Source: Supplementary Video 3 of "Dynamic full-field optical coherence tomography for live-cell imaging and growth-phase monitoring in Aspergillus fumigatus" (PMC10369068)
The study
The authors use D-FF-OCT, a dye-free interference microscopy method, to image the living mould A. fumigatus (strain ATCC 204305) inside agar and follow its growth stages.

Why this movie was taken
It is part of the live monitoring of development, without any drug. The fungus was grown for 24 h at 30°C on Sabouraud dextrose agar, then imaged at room temperature. Single panel: a projection through about 50 µm of depth. No stain is used; colour codes how fast the signal fluctuates at each pixel: blue for slow movements, green for intermediate, red for fast; mixed colours such as yellow are combinations. The printed clock runs from 00:00 to 02:50, most likely hours:minutes, which would fit about 10 min between distinct frames; some frames are repeats. Scale bar 25 µm.

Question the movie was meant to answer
How do the shape of the fungal structures and the movement inside them change, if at all, over the recording, and where?

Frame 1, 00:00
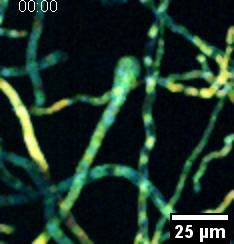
Aspergillus fumigatus grows as a mycelium of branching, walled tubes (hyphae), divided by septa whose pores let cytoplasm pass. Motors and bulk flow carry vesicles, mitochondria and nuclei through them, while turgor and secretion of new wall extend the tips. For asexual reproduction, a foot cell raises a thick stalk whose tip stops elongating and swells into a vesicle; in this species, phialides then bud from the vesicle's upper part and produce chains of conidia. The unstained contrast comes from moving intracellular scatterers, so the movie tests whether this motion and the cell's shape change together over nearly three hours.

After 24 h the colony already holds both programmes. Among hyphae mostly about 3–5 µm wide, one straight stalk about 4.5 µm wide ends in a smooth bulb about 11 µm across, most likely a young conidiophore that has switched from extension to swelling. No phialides or spores are visible on it. Its cytoplasm moves at a fairly even, intermediate rate through bulb and stalk. Neighbouring hyphae differ: a thick one nearby is uniformly faster, whereas several thin ones alternate active pockets with quiet stretches, probably cytoplasm squeezed between large vacuoles, or older, partly emptied compartments. Whether the bulb is still expanding cannot be judged yet.

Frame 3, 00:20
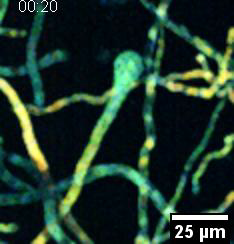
The conidiophore is swelling, which answers the open question and supports reading the bulb as a young vesicle. Its head widens from about 11 to 13 µm and its apex advances about 2 µm in 20 min, while the stalk keeps its width and base position. Because the head widens as well as advances, wall expansion is no longer focused at a narrow tip. Turgor is probably stretching a yielding apical wall while secretory vesicles deliver membrane and wall enzymes over a broad dome. If the head were a sphere, its volume would have risen roughly 1.7-fold, so cytoplasm or water must be entering, probably up the stalk.

Motion in the head stays intermediate and becomes more even, with no large quiet pockets, as expected if it is packed with cytoplasm. The lower stalk shifts toward faster fluctuations by 00:20, perhaps reflecting transport toward the head, but the signal gives no flow direction. Most neighbouring hyphae keep their shape while their active pockets shift, so the clearest growth is in the head.

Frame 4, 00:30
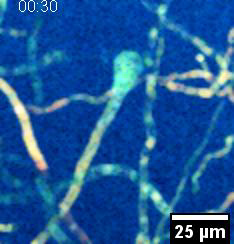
The young vesicle holds its size over these 10 min: its head stays about 13 µm wide and its apex stays in place, where the earlier average rate predicted roughly another 1 µm of advance. Swelling has therefore slowed, or proceeds in steps too small to resolve here. The head still fluctuates evenly at an intermediate rate and the lower stalk remains relatively faster, so the cytoplasm is still active while expansion is slight.

The slow signal now rises even in empty agar, pointing to sample drift or vibration, so the bluish shift inside cells cannot be read as slowing metabolism.

Local contrast is more informative. The arched hypha behind the stalk keeps its course, but its nearly continuous activity breaks into separate pockets, probably organelle-rich cytoplasm gathered between vacuoles, although the raised background may hide weaker stretches. In the beaded hypha beside the conidiophore, the main pockets stay put, suggesting local agitation within stable compartments more than bulk flow.

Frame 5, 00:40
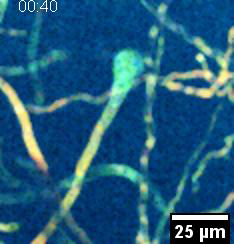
The arched hypha behind the stalk redistributes its activity while its wall keeps its course. The separate pockets over the crown merge into a nearly continuous active stretch, while the far limb, among the brightest parts at 00:30, becomes faint. The break-up noted earlier was therefore reversible, not a step toward permanent emptying. Cytoplasm or organelles probably shifted along the tube as vacuoles moved, but local activation and quieting would look the same at this interval. The hypha near the stalk base also quiets, whereas the beaded hypha keeps its main pockets, so neighbouring hyphae behave independently.

The young vesicle gains at most about 0.5 µm in width and apex position, near the measurement limit, fitting slow swelling. It still fluctuates evenly at an intermediate rate, with no phialides visible. The lower stalk remains faster than the head; its apparent speeding up is uncertain because the slow background in the agar has dropped.

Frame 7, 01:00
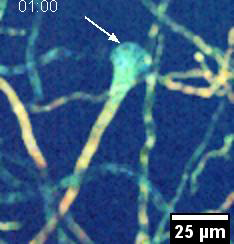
The young vesicle breaks out of its near-pause and changes shape, probably because phialides are starting to bud from its upper part. At 00:50 the head is still about 13 µm wide, but a faint new rim already lies over its apex, about 1 µm ahead of the earlier outline, and along one flank. By 01:00 it spans roughly 17–18 µm, its apex is about 3 µm further on than at 00:40, and the smooth bulb has become a broad cap. The added rim is mottled and fluctuates more weakly than the core, and it covers only the upper head, where this species bears phialides. The wall has probably softened at many small sites there, each fed by secretory vesicles. Individual phialides are not resolved, so renewed swelling with peripheral vacuoles remains possible, and a crossing hypha blurs one edge.

The stalk keeps its width and stays faster than the head, but its fast cytoplasm is no longer continuous: a quiet gap opens low in the stalk by 00:50 and widens by 01:00, probably a vacuole. In the arched hypha, the active stretch leaves the crown, appears beside the stalk, then beyond it, favouring cytoplasm moving along the tube over simple local quieting.

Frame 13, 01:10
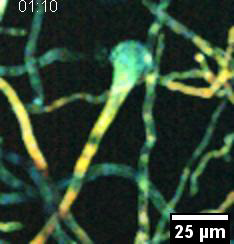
The conidiophore head keeps its new cap and enlarges only slightly, so the abrupt change before 01:00 gives way to slower expansion. The cap widens by about 1 µm to roughly 19 µm, and its apex advances just under 1 µm, while the stalk keeps its width.

The slow background in the agar has almost vanished, yet the upper rim still fluctuates more slowly than the core and stays mottled. Its slower motion therefore belongs to the cell. Crowded phialide buds with more confined cytoplasm would fit, though individual buds remain unresolved and peripheral vacuoles could look similar. The stalk remains faster than the head, but its apparent acceleration may just reflect the lost background.

A narrow quiet band now crosses the middle of the stalk, probably a vacuole displacing organelles; a new septum is possible, and persistence would help decide. The arched hypha regains activity over its crown, again showing reversible redistribution inside a fixed wall.

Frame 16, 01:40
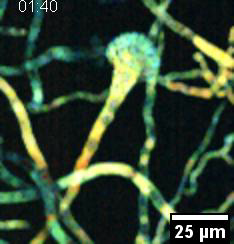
The conidiophore is probably building a layer of phialides: its cap grows steadily from about 19 to 23–24 µm across, its apex advances about 4 µm, and the stalk stays the same width. The rim has thickened and become finely grained with a scalloped edge, which favours many crowded outgrowths over renewed smooth swelling, though single phialides are not cleanly resolved and no spore chains are visible.

Motion now splits along the same anatomy. The faster fluctuations of the stalk reach up into the vesicle core, while the rim stays slower. The core may be stirring and supplying organelles to small, confined outgrowths, but flow direction is not measured.

The stalk's quiet band does not stay in place. A band lies 6–7 µm nearer the head at 01:20, holds there to 01:30, and is about 4 µm farther on by 01:40. If it is the same structure, it is mobile, which favours a vacuole over a septum; other quiet spots appear, and one near the neck lies slightly lower by 01:40, so not all keep step.

The arched hypha becomes active first in its far limb, then also beside the stalk, and finally across the crown as the far limb turns patchy. That suggests cytoplasm moving or becoming active from both sides, not one simple wave.

Vegetative growth continues too: a thin hypha near the arch's far limb extends a side branch, and its tip hooks and grows several micrometres toward a neighbour.

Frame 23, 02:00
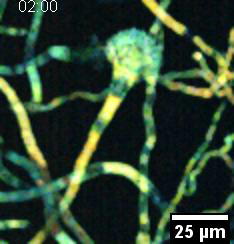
The conidiophore probably moves stalk contents toward its growing head. Three quiet spots in the stalk at 01:40 match three quiet bands at 01:50, with similar spacing but each about 7–8 µm nearer the head. By 02:00 the lower band has gained only about 2–3 µm more, and the upper pair is replaced by one broad quiet zone below the vesicle. If these are the same structures, they move in a fast step, then a slow one. Such movement, and a zone several micrometres long, argue further for vacuoles, now enlarging or merging, over septa. Vacuoles may fill the stalk as cytoplasm passes into the head.

The head widens to about 25 µm and its apex advances nearly 2 µm, fitting continued phialide growth. The vesicle core loses its fast fluctuations and turns mottled, so the core-rim split weakens; vacuoles in the core, or overlying phialides, could explain this. No spore chains are visible.

Two neighbouring hyphae seem to ship cytoplasm as long blocks. In the hypha beyond the head, a uniformly fast block moves past, its trailing edge advancing roughly 9 and then 15 µm per 10 min. In the arched hypha, the far-limb block seen at 01:50 lies over the crown by 02:00, about 17 µm on, leaving a quiet limb behind. Leading and trailing edges shift together along unchanged tubes, so bulk displacement fits better than local switching.

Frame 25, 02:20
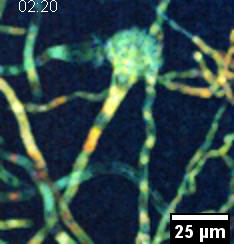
The arched hypha adds clear evidence of cytoplasm moving along a fixed tube. Its active block, about 17–23 µm long, leaves the far limb and crown, lies between crown and stalk at 02:10, and straddles the stalk crossing by 02:20, its trailing edge advancing roughly 20 µm and then about 10 µm. Its rear dims as its front advances, so displacement of cytoplasm, perhaps by expanding vacuoles, fits better than independent local switching. In the hypha beyond the head, the fast block's trailing edge moves on by a further 15–20 µm and nearly leaves view by 02:10. A thin, slow strand remains by 02:20, probably a remnant of cytoplasm in the emptied tube, though a thin hypha alongside could look alike.

The conidiophore head stays near 25–26 µm wide, so expansion has nearly paused. Its edge remains finely scalloped, without visible spore chains. The stalk's lower quiet zone creeps only about 2 µm toward the head. The upper zone's trailing edge advances about 4 µm while its leading edge holds, so it shrinks to a rounded spot in the vesicle's neck, as a vacuole would. The lower stalk slows while a middle segment stays fast, so the raised slow background alone cannot explain it.

Beside the head, a faint flared tube bears small radiating projections, possibly a second conidiophore.

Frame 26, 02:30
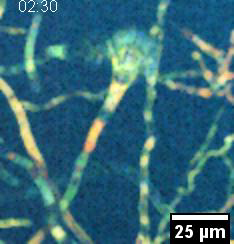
The conidiophore head has stopped measurably expanding: its apex and neck stay put, and the slightly narrower rim probably reflects contrast lost as the slow background rises again in the agar. Its interior is still reorganising. Active cytoplasm now forms a ring about 8–10 µm across around a mottled, quieter centre, probably a vacuole occupying the vesicle, though phialides seen end-on could look similar. A finger-like projection separates on one flank, supporting phialides, but no spore chains are visible.

In the stalk, the rounded neck spot holds its place while the quiet zone below creeps about 2–3 µm toward it. The fast segment behind lengthens toward the head with its rear fixed, so cytoplasm may be filling the space that the vacuole leaves. The lower stalk gains small quiet spots.

The arched hypha's block has left the stalk crossing, leaving only a faint patch farther along. Continued travel fits, but fading cannot be excluded. The second conidiophore remains unconfirmed because its projections are lost in the background.

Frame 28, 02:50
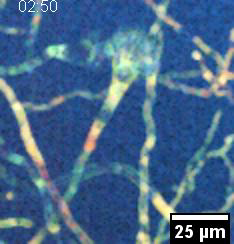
The second conidiophore is now well supported: the flared tube beside the main head brightens at its neck, and thin outlines diverge from it around a quiet interior to an arc of small projections. This fits a vesicle largely filled by a vacuole and capped by phialides. Its probable stalk also becomes more active.

The main conidiophore has stopped measurably expanding. Its core ring breaks up into a brighter patch, while the rounded neck spot and the stalk's quiet zone hold nearly still, so transport toward the head has slowed. The sharp rear edge of the fast segment stays fixed, perhaps at a septum. No spore chains are visible.

The arched hypha refills: faint activity returns over its crown by 02:40, then a bright block at least 10 µm long occupies its far limb by 02:50, its wall unchanged. Beyond the head, the emptied hypha also regains activity: a front advances along the course of its thin strand, roughly 10 µm by 02:40, and passes a crossing by 02:50 with a quiet gap behind it. A gap behind an advancing front fits refilling of an existing tube better than tip growth. Beside the stalk base, the thick fast hypha's sharp end loses its contrast, as weaker fast activity now continues beyond it along the same line; a released barrier or an overlapping hypha could explain this.

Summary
*A. fumigatus* feeds and spreads through walled hyphae whose cytoplasm is moved by motors, bulk flow and perhaps vacuole expansion. Some compartments stop extending and build conidiophores, where stalk contents supply a swelling vesicle and then phialides. Here one conidiophore ran through much of that sequence. Its smooth head, about 11 µm wide at 00:00, reached 13 µm by 00:20 and nearly paused until about 00:40. A faint rim appeared by 00:50; the head then broadened to 17–18 µm by 01:00, 19 µm by 01:10 and 23–24 µm by 01:40, gaining a fine, scalloped edge that probably consists of phialides. Expansion slowed near 25–26 µm by 02:20. The apex advanced roughly 12 µm overall, while the main stalk kept its width. Quiet zones, probably vacuoles, lay progressively nearer the head from 01:10, moved most clearly between 01:40 and 01:50, then slowed and nearly stopped after 02:30. Most other hyphae kept their course while blocks of active cytoplasm shifted inside them, and a second conidiophore became recognisable. No spore chains became visible, which need not mean too short a recording: gel-embedded *A. fumigatus* conidiophores form phialides but no conidia until they reach air (PMC3764054).

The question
The movie answers the shape question clearly and the movement question partly. The largest change in shape is in the conidiophore head: compare 00:00, 00:40, 01:10 and 02:20. Most surrounding hyphae hold their form, but vegetative growth continues: one short hypha lengthens by about 8 µm over the recording, and a thin one forms a side branch by 01:00 and extends a hooked tip after 01:10.

Movement changes throughout the mycelium. The lower stalk is already faster than the head at 00:20, and fast motion reaches the vesicle core by 01:40 before fading there. By 02:20 a fast segment lies between a quiet zone and a slower lower stalk, and this pattern persists at 02:50. The arched hypha empties and refills within a fixed wall. Flow inside the cells is not measured directly, only displacement of active and quiet zones every 10 min, and the fluctuating slow background (strong at 00:40 and 02:50) prevents reading bluish shifts as slower metabolism.

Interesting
1. The stalk's quiet zones move headward while the head enlarges. Expanding vacuoles may push cytoplasm into the vesicle. Vacuoles are plausible because gel-embedded stalks are usually highly vacuolated (PMC3764054) and vacuole contents give no signal in a related dynamic imaging method (PMC11595662). I am less confident about the pushing. A vacuolar dye with faster imaging, and mutants with impaired vacuole fusion, would test this.

2. The fast stalk segment keeps a sharp rear edge from 02:10 to 02:50, while the stalk below grows slower and quieter. A septum, perhaps with a plugged pore, could isolate the reproductive compartment. Confidence is low, since a vacuole boundary could look alike. Calcofluor white would show septa, tagged Woronin-body protein HexA would show plugging, and photobleaching would test exchange.

3. Long active blocks travel along fixed tubes. In the arched hypha, one moves from far limb to stalk between 01:50 and 02:20, by roughly 10–20 µm per 10 min, after a fainter passage the same way from 00:30 to 01:00; its far limb then becomes active again by 02:50. A fast block crosses the hypha beyond the head between 01:40 and 02:10 at a similar rate. Cytoplasm may be shipped in batches between compartments. I am fairly confident of displacement because leading and trailing edges shift together, less so of what drives it. Photoconvertible cytoplasmic protein and labelled nuclei, imaged every few seconds, would show the flow.

